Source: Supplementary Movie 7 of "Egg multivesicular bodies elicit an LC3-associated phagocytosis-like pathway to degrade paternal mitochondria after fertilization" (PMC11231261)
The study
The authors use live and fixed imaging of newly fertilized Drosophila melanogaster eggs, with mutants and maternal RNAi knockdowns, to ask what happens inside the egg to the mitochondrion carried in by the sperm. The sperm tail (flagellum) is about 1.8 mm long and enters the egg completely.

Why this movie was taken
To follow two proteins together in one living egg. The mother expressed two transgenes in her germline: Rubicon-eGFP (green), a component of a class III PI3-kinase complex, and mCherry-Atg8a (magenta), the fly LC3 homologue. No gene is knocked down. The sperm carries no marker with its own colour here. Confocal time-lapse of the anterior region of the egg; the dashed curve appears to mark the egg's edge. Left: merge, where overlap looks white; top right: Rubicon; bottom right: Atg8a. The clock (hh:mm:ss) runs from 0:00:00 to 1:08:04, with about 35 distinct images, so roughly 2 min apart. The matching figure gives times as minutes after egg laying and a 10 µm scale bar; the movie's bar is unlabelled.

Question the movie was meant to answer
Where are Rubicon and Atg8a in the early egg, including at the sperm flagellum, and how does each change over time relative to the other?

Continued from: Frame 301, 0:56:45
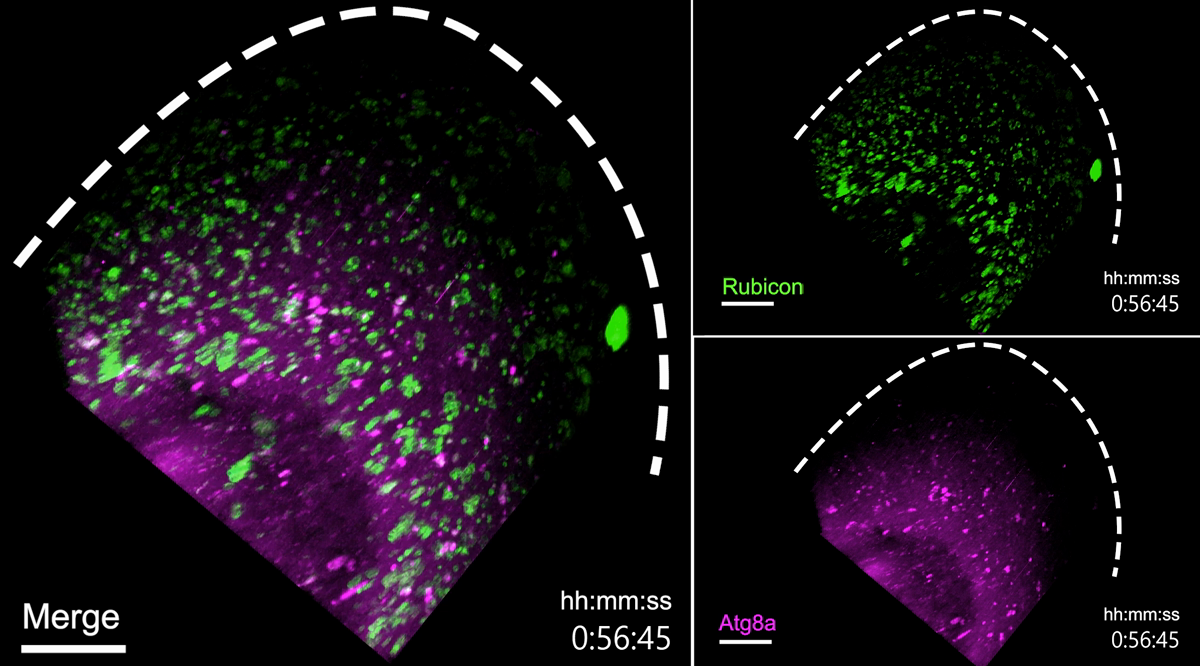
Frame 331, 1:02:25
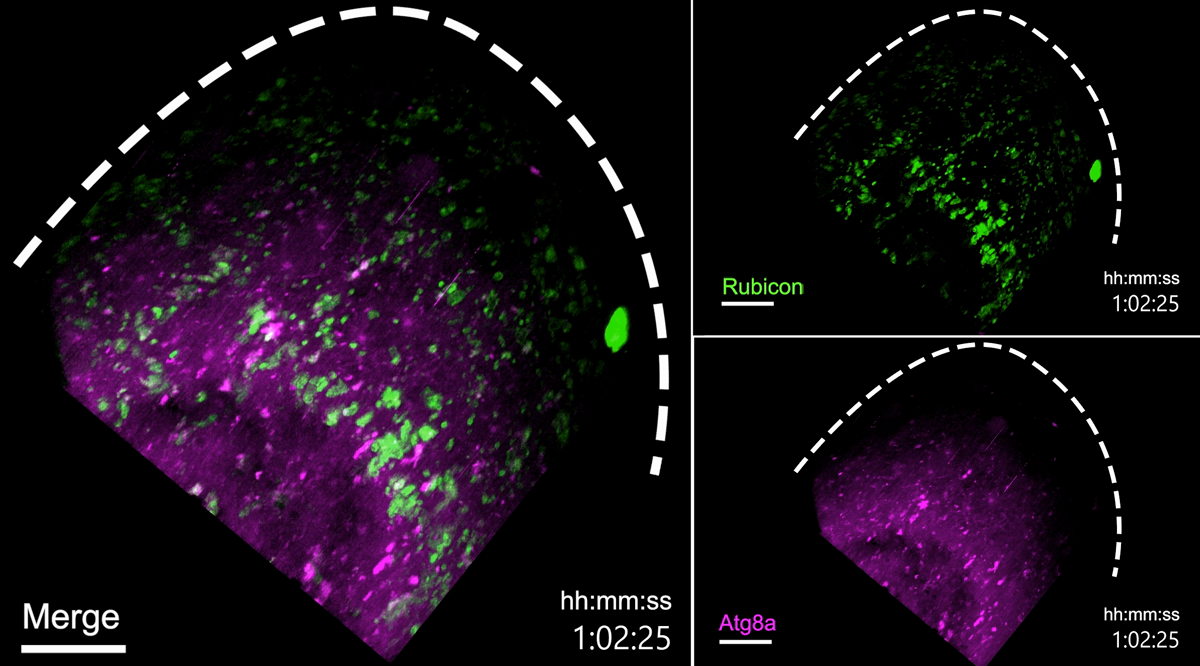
The egg's cytoplasm has been reorganised, and still neither protein marks a recognisable flagellum. Free Rubicon vesicles cover only about 60% of their earlier area and have thinned most toward the anterior, while large Rubicon-rich clumps now form an oblique band along the margin of the deep zone. Flow probably swept vesicles together there. Some may also have lost Rubicon or left the imaged depth, and no image between these two clock times shows the route.

The cluster carrying both proteins is probably still present, slightly displaced and more compact, with Rubicon and Atg8a largely side by side. That favours attached compartments over one fully merged body.

Diffuse Atg8a has become more even and reaches farther anteriorly, while the deep patch has dispersed and more small Atg8a bodies dot the still Rubicon-poor deep zone. A cell-cycle change around a nucleus could disperse the patch, but so could flow. A faint, round Atg8a patch now lies nearer the anterior edge. In another egg from this study, similar round Atg8a patches appear together, spaced apart, and soon vanish, as nuclei going through synchronous cycles might, so this one is plausibly a nucleus arriving in view.

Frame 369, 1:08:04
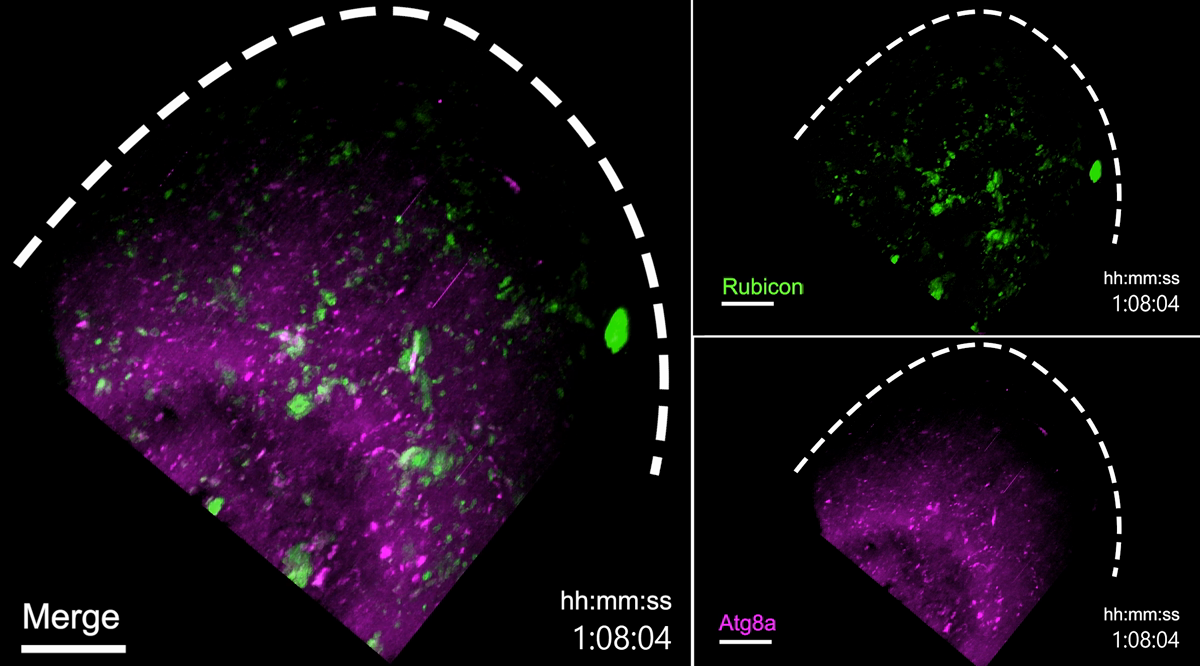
The egg's Rubicon-bearing compartments are now far fewer, and much of what remains is gathered into larger, irregular assemblies. The oblique band of clumps has broken up, and small free vesicles have thinned throughout, while cytosolic Atg8a persists. Fusion or clustering, Rubicon release and flow out of the imaged depth could all contribute; no image between these times separates them. The straight Atg8a streaks and the bright edge body have barely moved, so whole-egg drift is unlikely.

Some assemblies are newly elongated: a Rubicon-rich rod encloses or flanks a straight Atg8a-rich core, and curved rows of Atg8a bodies run between it and Rubicon clumps deeper in the egg. These could be flagellar fragments carrying both proteins, but merged maternal vesicles would look similar. The mixed cluster probably persists, still only partly overlapping.

The movie therefore shows extensive Rubicon on the flagellum first, then Atg8a on parts of it while Rubicon is still there, and later the loss of both from view. Rubicon-first order is supported for the strands where Atg8a appeared. Most of the visible coat faded without a matching Atg8a coat, so a general handover is not demonstrated.

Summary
The fertilized egg coats the sperm flagellum with Rubicon, adds Atg8a to parts of it, then loses both from view while its own vesicles are remodelled. At 0:00 Rubicon already lines long coiled strands, almost certainly the flagellum: in another egg of this study with a labelled sperm mitochondrion, Rubicon lies along it. Atg8a is cytosolic and in bodies, many shared with Rubicon. In fly glia, Rubicon and Atg8a conjugation act together on phagosomes holding axon debris (PMC10227080), a possible parallel. Small Rubicon-ringed vesicles, probably endosomal, are a plausible source of the coat, but no fusion was resolved. At 0:11:36 to 0:17:18 thin Atg8a lines appear along particular strands, and one loop keeps its line to 0:34. Meanwhile free vesicles multiply toward the anterior but mostly lack Atg8a. From 0:28 they thin out. The strands break up at 0:40 to 0:45 and are unrecognisable by 0:51. By 1:08 the remaining Rubicon lies mostly in irregular assemblies, some with Atg8a. Release, fragmentation and movement out of the imaged depth could all contribute to the loss.

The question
The movie answers this largely, though not to the end. Rubicon marks vesicle membranes and long stretches of flagellum (0:00 to 0:40). Atg8a is mainly cytosolic and in bodies, but it also lines parts of the flagellum: an oblique strand at 0:11:36, that strand's probable continuation and the large loop at 0:17:18, and the loop most clearly at 0:28:35. It exceeds the signal on vesicles of equal Rubicon, so it is not spillover. Rubicon comes first, by roughly 6 to 17 minutes or more after the first image depending on the strand; the two then coexist, and Atg8a never coats the flagellum as widely. Rubicon fades from 0:39:48 to 0:51:06 without a matching Atg8a coat. Other eggs of the study agree in part: fine Atg8a lines appear near the anterior by 0:15 on one movie's clock, whereas with rubicon knocked down none was evident at 0:25 and bright ones were present at 0:50. Together these suggest that Rubicon promotes timely Atg8a recruitment; this movie alone shows order, not cause. Whether the mixed assemblies at 1:08:04 are flagellar fragments cannot be told.

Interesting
1. Free vesicles and flagellum part ways in Atg8a. The share of Rubicon-marked area carrying Atg8a bodies falls from about 32% to 7% by 0:22:53, while Atg8a lines appear on the flagellum. The flagellum may draw Atg8a-bearing compartments or conjugation to itself. The trend is clear, its cause a guess. Tracking single vesicles every few seconds, with and without a sperm, would test it.

2. Flagellum and free vesicles lose visible Rubicon over overlapping periods. In the egg with a labelled sperm mitochondrion, Rubicon on the strands peaks around 0:16 to 0:23, then strands, mitochondrial signal and free vesicles all fade by about 0:45. The recurrence makes chance focus drift less likely, and bright remaining vesicles argue against bleaching as the main cause. The egg may retire this whole compartment. Full-depth volumes of unfertilized activated eggs would test whether the flagellum is needed.

3. A deep zone becomes poor in Rubicon vesicles from 0:17, and a diffuse Atg8a patch there sharpens, then disperses by 1:02, when a round patch appears anteriorly. In another egg several such patches appear and vanish together, so nuclei in cell cycle are a reasonable guess. The clearest stretching of vesicles, at 0:17 and 0:57, suggests pulses of flow; in other fly embryos cortical contractions drive such flows in cycles 4 to 6 (PMC10645513). Histone and tubulin markers with faster imaging would link the two.

